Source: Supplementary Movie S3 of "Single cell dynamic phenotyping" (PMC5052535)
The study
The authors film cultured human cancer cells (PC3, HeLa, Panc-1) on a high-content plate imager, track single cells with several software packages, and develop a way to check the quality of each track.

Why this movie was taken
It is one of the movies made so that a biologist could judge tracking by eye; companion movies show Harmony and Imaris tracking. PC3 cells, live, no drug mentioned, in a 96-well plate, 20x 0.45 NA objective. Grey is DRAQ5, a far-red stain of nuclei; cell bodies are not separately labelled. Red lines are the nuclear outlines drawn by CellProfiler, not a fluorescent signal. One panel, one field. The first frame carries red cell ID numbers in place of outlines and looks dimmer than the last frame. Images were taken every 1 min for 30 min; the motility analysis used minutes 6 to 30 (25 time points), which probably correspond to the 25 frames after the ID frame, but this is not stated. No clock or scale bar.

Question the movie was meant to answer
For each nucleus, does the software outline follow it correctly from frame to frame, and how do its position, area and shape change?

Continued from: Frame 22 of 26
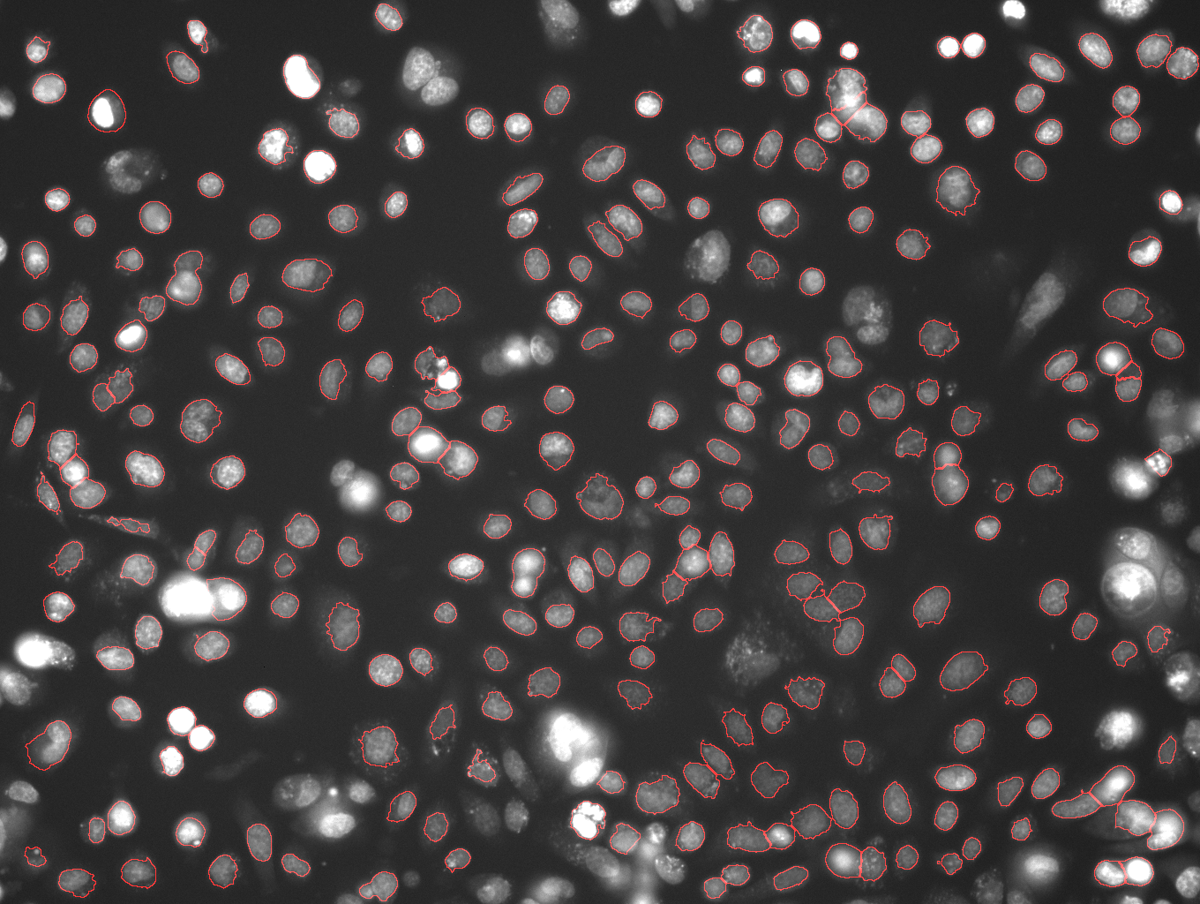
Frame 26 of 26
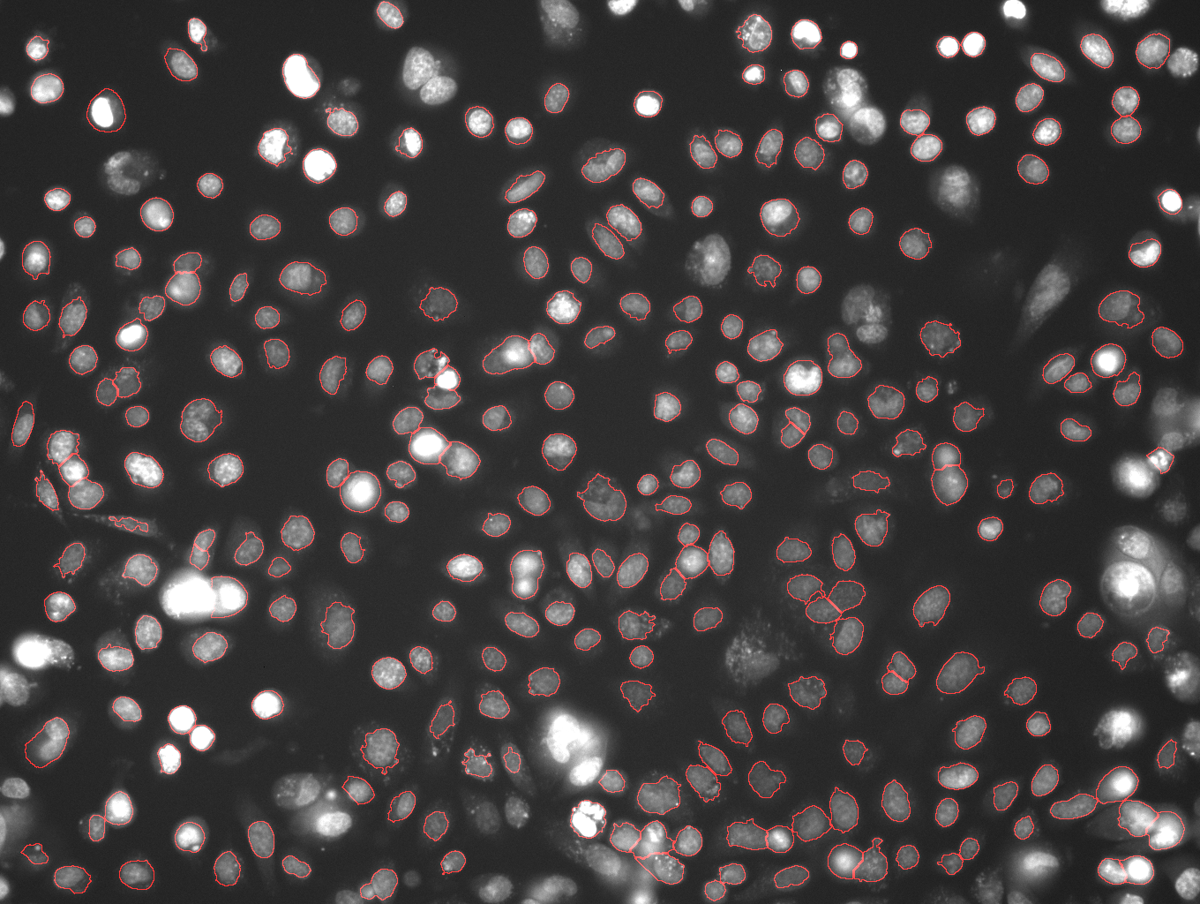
The PC3 population ends attached and without visible division, but quieter and brighter than it began. The typical nucleus now moves only about half as far in four minutes as at the start, and those along the upper edge have almost stopped, although they began as mobile as the rest. Strongly bright nuclei have roughly tripled, to about 32, with the largest increase near that edge. DRAQ5 has therefore continued to accumulate or become more accessible, probably with some cells rounding or dying; a change of focus could add to it.

At lower left, the nucleus beside the bright pair, dim and mottled at the start, is now intense and compact and edges away by only about a tenth of its diameter. That slow shift fits weak crawling or loosely held adhesion. The tiny intense point in the pale cluster persists, which favours a compact DNA fragment over passing noise.

The blurred bright cell left of centre has intensified into a sharp-cored sphere, and it and its small companion regain outlines abruptly while staying in place, whereas a large hazy nucleus and the touching pair at upper right lose theirs. These cells have neither arrived nor left; out-of-focus light and cytoplasmic haze probably make detection unreliable. The split nucleus right of centre shows no chromosome separation, so it is no evidence of division. The newly intense, round nuclei are consistent with early pyknosis, but a death marker would be needed.

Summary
PC3 cells move by actin-based protrusion, adhesion turnover and actomyosin contraction. DRAQ5 reveals only the nucleus each cell carries with it. Over about 24 minutes most cells stayed attached with interphase-like nuclei, yet they crawled: apart from a slight drift of the whole field, the typical nucleus moved about half its diameter and roughly one in five moved more than a full diameter, usually along a nearly straight path.

The fastest was one nucleus upper right of centre. It drew in a narrow end and rounded (frames 2–8), ran about two nuclear lengths (frames 8–18), then nearly stopped. One smooth track makes active migration more likely than brief release.

Two changes affected the population. Movement declined steadily, to about half its starting rate by the end. DRAQ5 signal rose unevenly while the background fell: nuclei along the upper edge of the field gained about two thirds, those elsewhere about a fifth, and strongly bright nuclei rose from about 10 to 32. The upper-edge cells also slowed most. At lower left, a dim nucleus beside the bright pair moved about its own diameter and became 2.7 times brighter without shrinking. The movie does not report the cause. DRAQ5 is toxic to HeLa cells and sensitises them to light (PMC4600740), so dye or light stress is possible, as are continuing dye uptake and focus change.

Small pale bodies moved more abruptly, probably as loosely attached cells or fragments. No chromosome separation was visible, so no division is shown.

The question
The movie answers partly. For isolated, flat nuclei, outlines follow position and general shape well (frames 2–26), showing gradual displacement, rounding, bending or turning. They fail where nuclei touch, stack or carry cytoplasmic haze. The upper-left touching pair is outlined in frame 6 but not in 14, 18 or 26. The blurred bright nucleus left of centre is lost in 18 and outlined again in 26. A large upper-right nucleus, outlined in 6–22, is missed in 26. Some splits seen in frame 6 disappear by 14 without division. Area is therefore less trustworthy than position. Identity linking cannot be judged, because IDs appear only in frame 1, which shows the same image as frame 2.

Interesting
1. A rounded nucleus at upper left already has a dense part on one side in frame 2; it brightens mainly after frame 14 and is an intense mass by 22. This could be early apoptotic condensation, but its neighbours brighten too, so dye uptake, tilting or a vacuole pressing on the nucleus could look similar. Confidence is low to moderate. Annexin V, a caspase-3/7 reporter and z-stacks would test it.

2. Near the right edge, a bright round body sits inside a ring beside another nucleus in every frame shown. This could be one cell engulfed by another, as in entosis, or merely stacked cells. Confidence is low to moderate. Membrane and LAMP1 labels with confocal sectioning, then ROCK inhibition, would help.

3. Cells near one edge of the field slow and brighten together. This could be a local stress, uneven dye supply, or a tilt in focus. Confidence is high for the pattern and low for the cause. Unstained, GFP-labelled cells filmed at the same and at lower light dose, with a viability dye, would separate these. For the running cell, LifeAct, a paxillin reporter and gentle flow would separate traction from detachment.

